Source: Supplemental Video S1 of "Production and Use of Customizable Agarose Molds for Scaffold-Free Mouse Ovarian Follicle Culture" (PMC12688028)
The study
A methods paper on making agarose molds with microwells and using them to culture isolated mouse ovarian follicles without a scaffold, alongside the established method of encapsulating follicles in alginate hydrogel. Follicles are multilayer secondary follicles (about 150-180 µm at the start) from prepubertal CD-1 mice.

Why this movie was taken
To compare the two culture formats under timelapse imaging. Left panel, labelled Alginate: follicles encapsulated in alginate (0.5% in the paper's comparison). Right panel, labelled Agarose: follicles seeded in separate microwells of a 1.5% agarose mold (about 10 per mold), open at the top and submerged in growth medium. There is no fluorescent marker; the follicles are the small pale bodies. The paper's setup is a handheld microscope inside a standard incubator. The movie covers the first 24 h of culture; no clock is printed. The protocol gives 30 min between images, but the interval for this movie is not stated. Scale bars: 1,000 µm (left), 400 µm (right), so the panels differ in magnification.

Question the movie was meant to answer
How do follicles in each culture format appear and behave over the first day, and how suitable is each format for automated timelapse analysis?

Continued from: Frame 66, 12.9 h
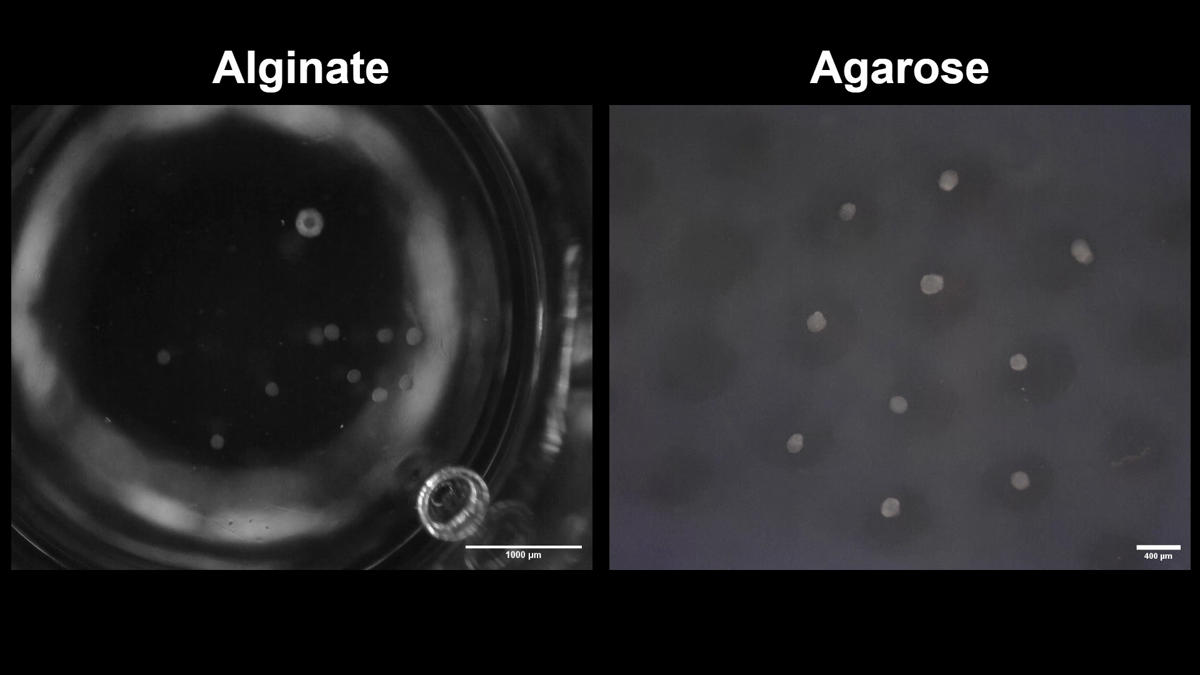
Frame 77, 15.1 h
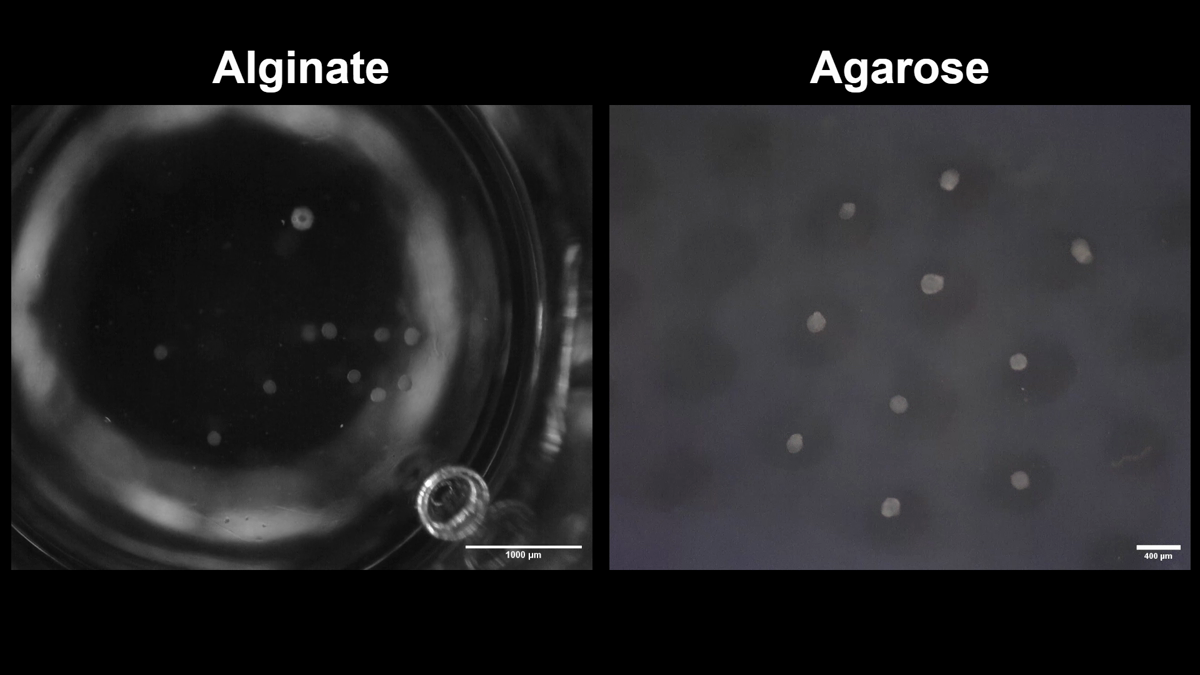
The bubble trapped in the alginate is probably dissolving. The ring-shaped body shrinks gradually by about a fifth in diameter, nearly half its volume if spherical, as expected when gas leaks through a water-rich gel into the medium. Intact follicles beside it do not shrink, which strengthens its identification as a bubble.

The gel stays near its new place but creeps slightly, then makes a small step after 14.7 h. The leftmost follicle has moved some 45 µm and several on the right hardly at all, so the gel is not simply sliding or turning as a rigid body. The blurred follicle shifts away from its sharp neighbour, widening their centre-to-centre separation by about 30 µm. A slight tilt could do this to follicles at different depths, perhaps aided by lost buoyancy, although soft gel could also deform. Either way, the pair is unlikely to be attached.

All ten follicles in each format remain compact, and those in agarose keep their wells, with no clear growth or granulosa outgrowth.

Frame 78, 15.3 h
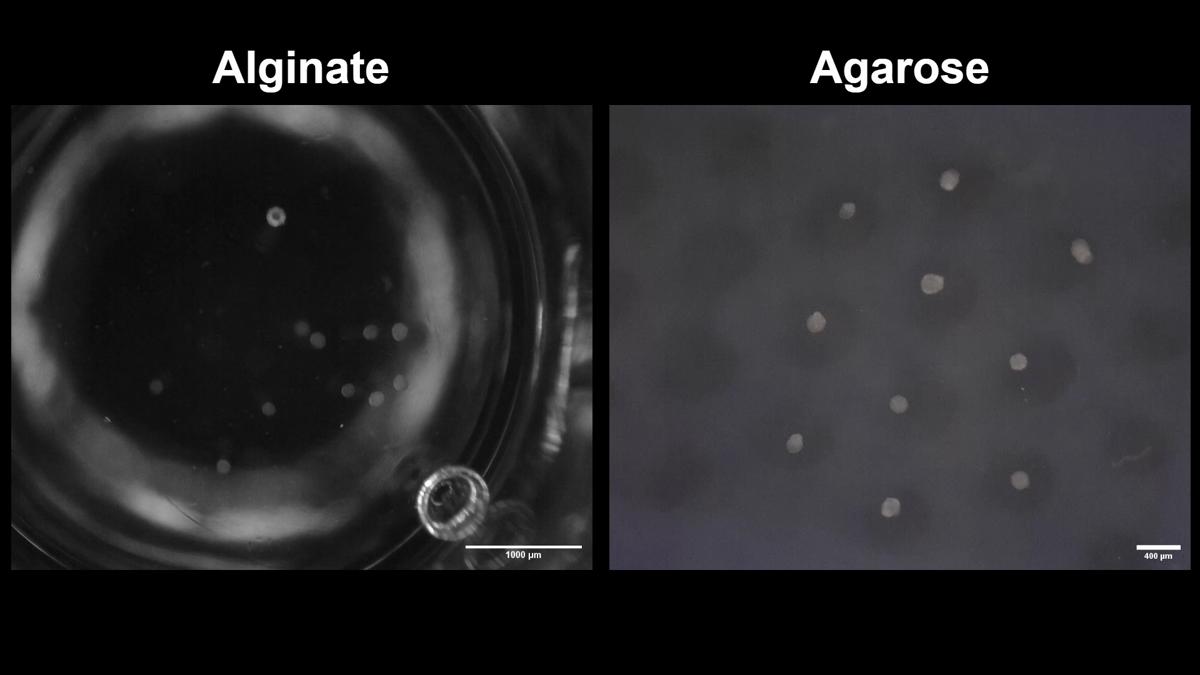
The alginate gel has made its largest turn since the slide, carrying its follicles counterclockwise by about 9 degrees, opposite to most of the earlier swings. The leftmost follicle dropped about 300 µm and the bubble swung left by about 220 µm, while some follicles near the right rim moved only about 30 µm. The turn was not purely in-plane. The blurred follicle and its sharp neighbour turned clockwise relative to each other, against the gel, yet stayed about 170 µm apart, and another follicle moved nearly 70 µm off a rigid turn. Tilt seen across different depths could do this, but soft 0.5% gel may also have deformed. The steady separation slightly weakens my case that the pair is unattached.

The bubble narrows by about 12% in this step, faster than before. A dissolving bubble narrows ever faster because its surface grows relative to the gas left inside, so no focus change is needed to explain it.

All ten alginate follicles remain compact, so passive transport has left no visible damage. The agarose panel still holds its previous image.

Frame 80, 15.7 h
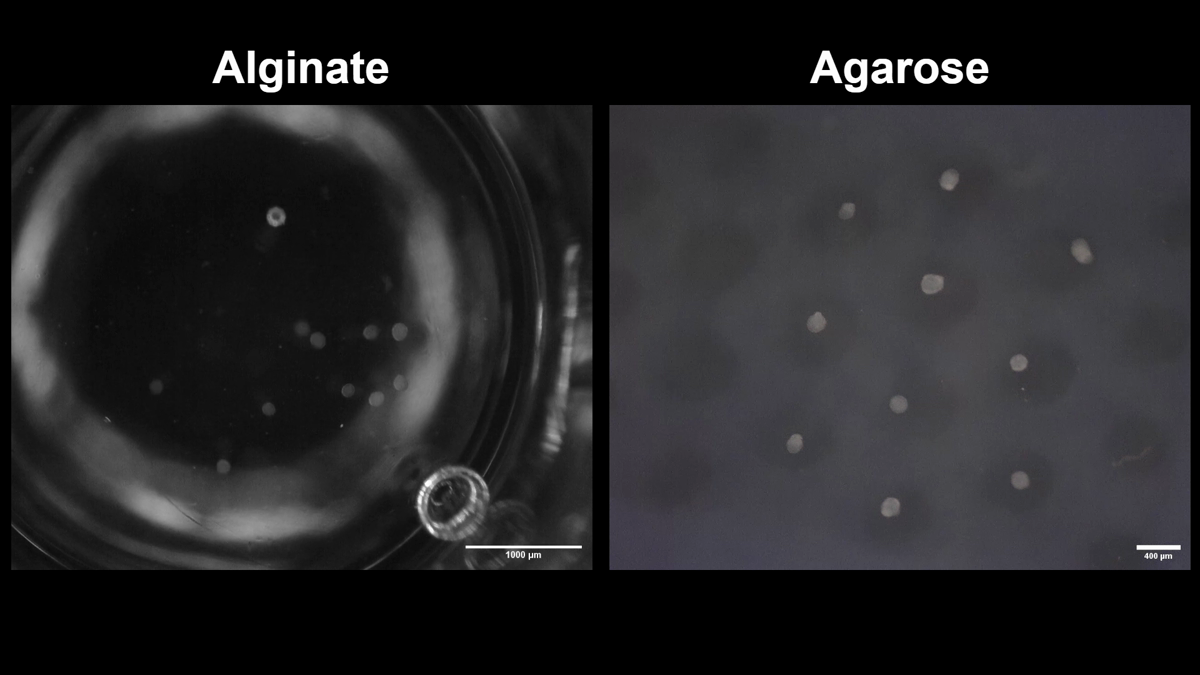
The alginate follicles cannot be judged over this step, because their panel still holds the image recorded after the large turn. It therefore does not show whether the gel rested, recoiled or kept moving, and it cannot separate a tilt from a lasting deformation of the soft gel. The unchanged bubble is likewise no sign that gas loss has slowed. All ten follicles in that image are round and compact.

The agarose panel has one new image. Each follicle keeps its well, and the follicle left of the central one still carries a low knob, so its surface tidying is incomplete and the attached tissue has neither spread nor detached. The angular follicle beside two small specks sits about 9 µm from its last position, less than a tenth of its diameter, which could be a slight settling on the well floor. So short a step says little about growth or oocyte health.

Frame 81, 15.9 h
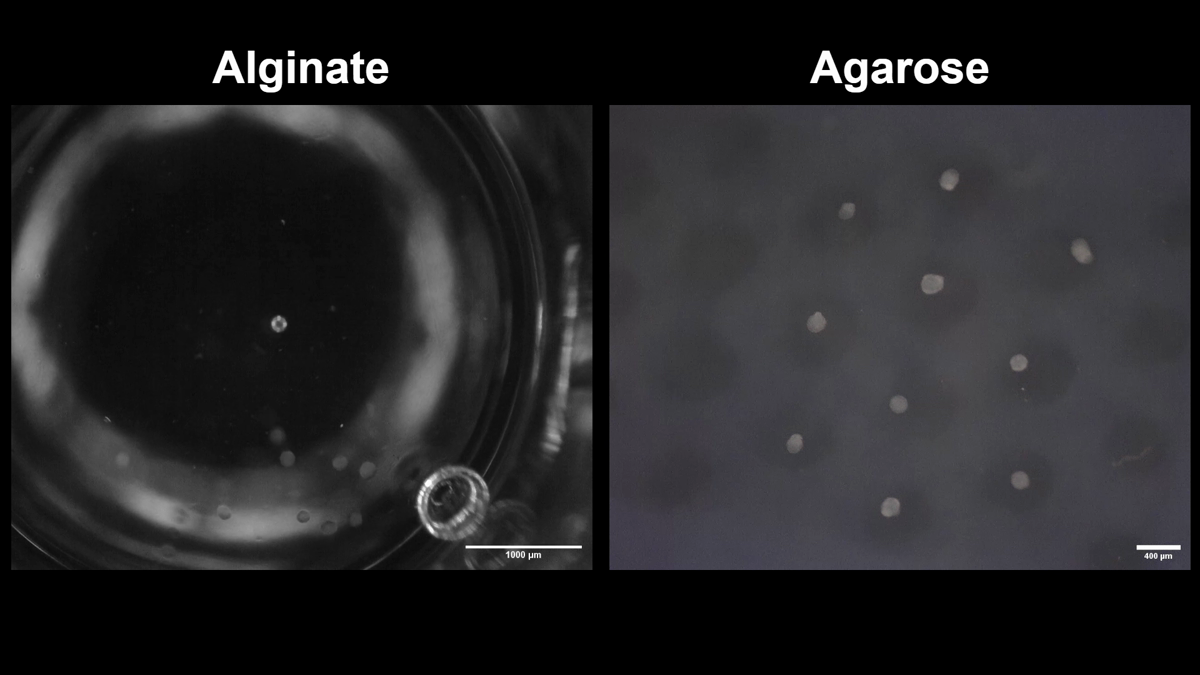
The alginate gel has been pushed across the well again, carrying its follicles toward the lower rim. The bubble and follicles moved roughly 0.7 to 1.2 mm and turned clockwise together by about 15 degrees, reversing the last turn. Widely separated follicles nearly kept their spacing while the wall and fixed specks stayed put, so the gel moved, probably driven by medium disturbance or handling.

The blurred follicle and its sharp neighbour turned nearly twice as far as the gel, and their centres separated from about 170 to 205 µm. A gap now shows between them, so they are very probably not attached. Tilt across depths would explain this. The bubble narrowed by another 13% from one recorded image to the next, in line with the speeding gas loss of a shrinking bubble.

All ten alginate follicles can still be accounted for, but several are faint against the bright rim, where they could escape automated detection without being damaged. The agarose follicles keep their wells and outlines.

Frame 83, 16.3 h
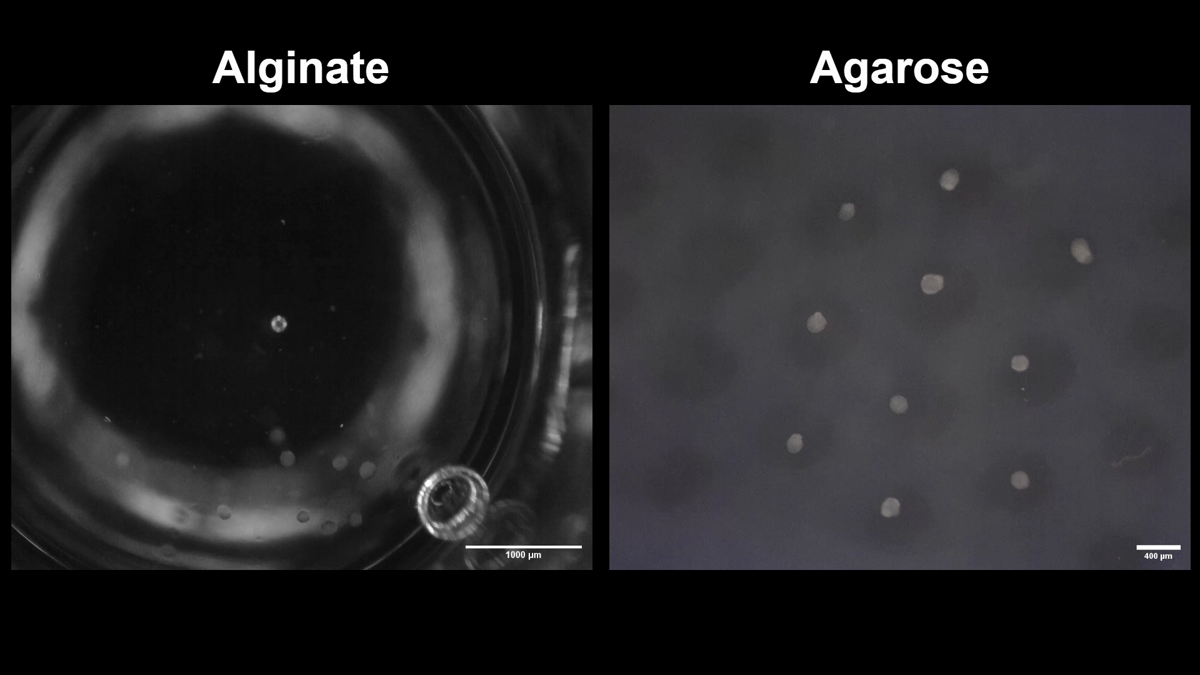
The alginate follicles cannot be compared over this step, because their panel holds the image recorded after the push toward the lower rim. The steady gap between the blurred follicle and its sharp neighbour, and the bubble's unchanged size, therefore do not show that the gel has settled or that gas loss has paused. All the follicles in that image keep compact outlines.

In agarose, one new image shows all ten follicles in their wells. The follicle left of the central one keeps its low knob. The angular follicle beside two small specks has shifted sideways by about 10 µm and its corners have turned slightly, as if it were beginning to roll on the well floor; the agarose gives its cells little to grip, so its own weight or a change in attached tissue could unbalance it. Granulosa cells may be dividing in both formats, but the oocytes remain unresolved, so this step shows intact outlines rather than proven health.

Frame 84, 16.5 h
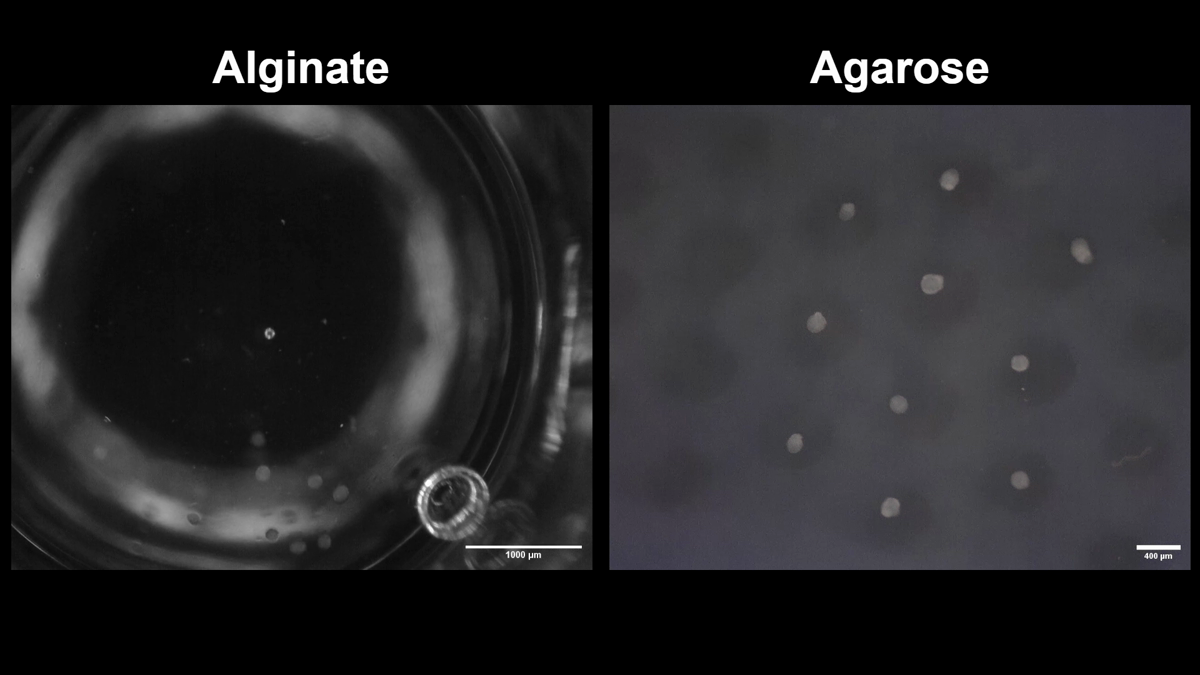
The alginate gel is turning again, carrying its follicles clockwise by about 7 degrees around a region nearer the bubble. The bubble moved about 110 µm and the follicles roughly 180 to 330 µm, while widely separated ones nearly kept their spacing. The blurred follicle moved about 75 µm further from its sharp neighbour, to roughly 280 µm between centres, so the two are clearly separate follicles; tilt or deformation of the gel could account for the change. The gel has now moved in each of the last three recorded images, about half an hour apart, so it may not have rested between them.

The bubble narrowed by about a third since the previous image. Gas escapes through the surface, and a small bubble has much surface for little gas, so its diameter falls ever faster as it dissolves; surface tension adds only slightly at this size.

The alginate follicles still in view stay round and compact. The agarose panel holds its previous image, so its follicles cannot be compared here.

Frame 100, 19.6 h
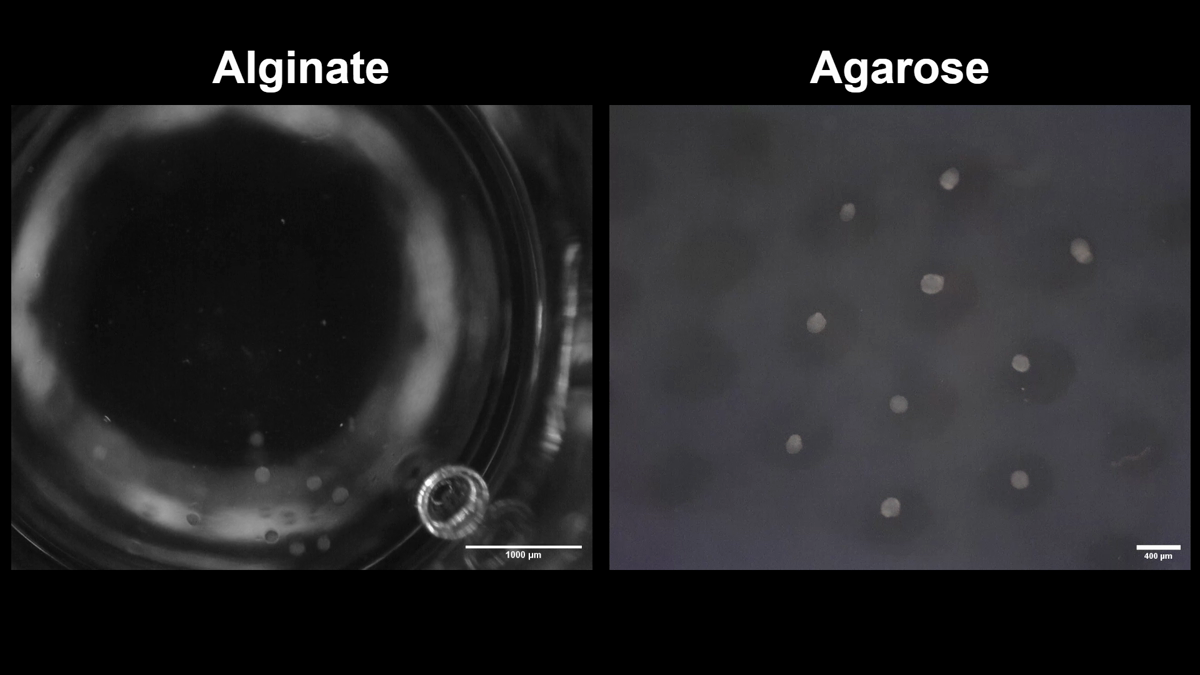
The bubble trapped in the alginate has gone, most likely dissolved. It was already small at 16.5 h and is missing from the next recorded image, at 16.9 h, without reappearing, while neighbouring follicles and specks stay in place and in focus. This completes a smoothly quickening shrinkage and settles that the ring was never a follicle.

The gel then holds its follicles almost still for about three hours, shifting them by only some 10 µm. Several recorded images agree, so this rest is real. Losing the bubble's buoyancy may have helped the gel settle, but it also rested for hours earlier with the bubble present, so calmer medium explains it equally well.

The alginate follicles in view remain round and compact. In agarose, the angular follicle beside two small specks finishes a slow shift of about 20 µm, with its corners turning, by 18 h; it probably rolled slightly on the well floor. Another, low on the left, slides about 10 µm. All ten keep their wells and some knobs persist. Neither format shows granulosa outgrowth.

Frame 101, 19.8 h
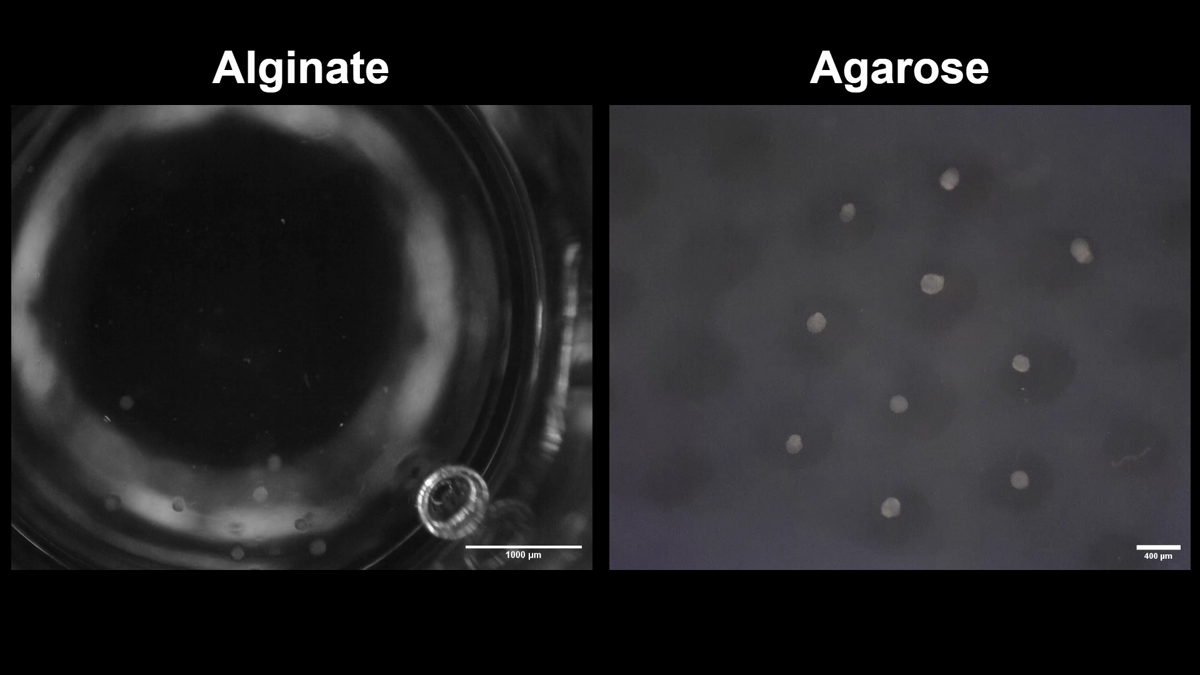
The alginate gel has broken its three-hour rest with the largest turn so far, carrying its follicles about 27 degrees clockwise around a pivot near the lower rim. The leftmost and rightmost follicles each moved nearly 500 µm, yet kept their spacing within a few percent, and fine specks in the gel turned with them while marks on the well stayed put. The gel therefore rotated almost rigidly, with the blurred and sharp follicles turning only slightly more than the rest, as a small tilt would produce. Medium disturbance or handling is the probable cause. Loss of the bubble evidently did not anchor the gel, so calmer medium now better explains its long rest.

Eight follicles are visible, all compact. One emerges near the lower left rim, while two were probably carried out of view; their absence does not indicate tissue loss. All ten agarose follicles keep their wells and outlines, undisturbed and individually identifiable.

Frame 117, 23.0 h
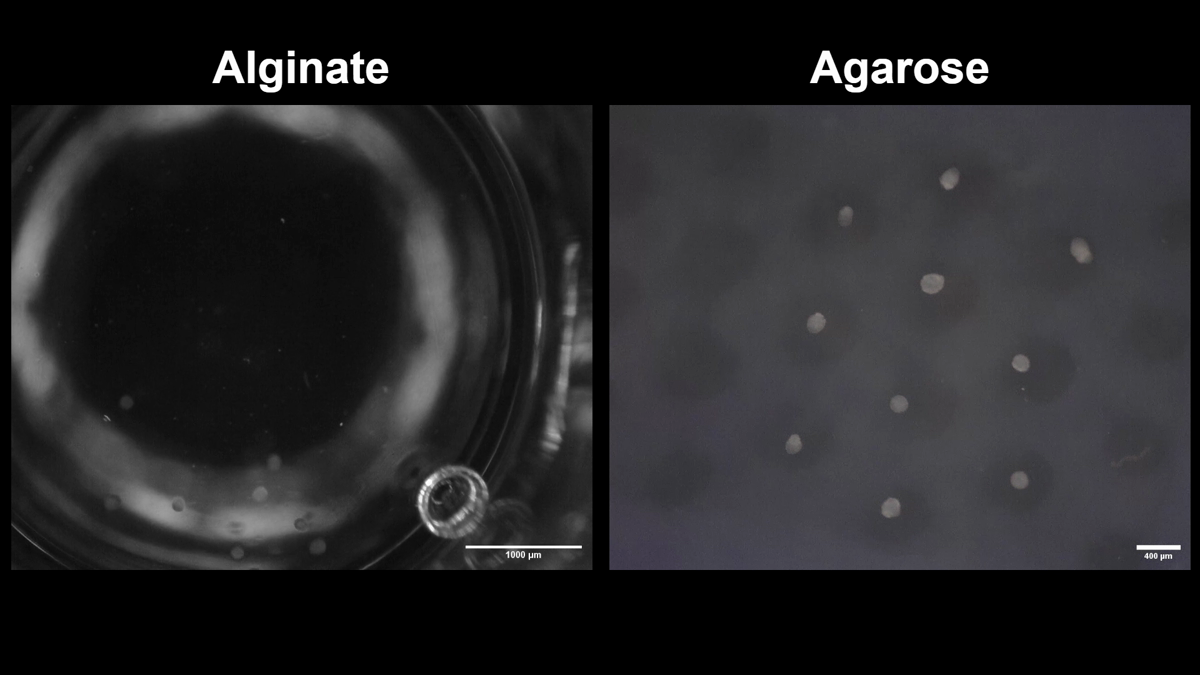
One agarose follicle, the upper-left one in the group, is slowly shifting and probably turning inside its own well. It holds still until about 20.8 h, then creeps roughly 35 µm, about a quarter of its diameter, by 23.0 h, while its tilted outline becomes more upright. The other nine stay put, so neither the mold nor the camera moved. Agarose gives cells little to grip, so the follicle probably rolled or slid slightly under its own weight. Contraction or rearrangement of attached theca or stromal cells could have changed its balance, and a local medium current is also possible. The microwell therefore confines a follicle without fixing it, yet the shift is far too small to confuse its identity.

The alginate gel rested throughout, its eight visible follicles holding their positions, so its large turn was again followed by a real, hours-long rest. Neither format shows clear growth, granulosa outgrowth or breakdown.

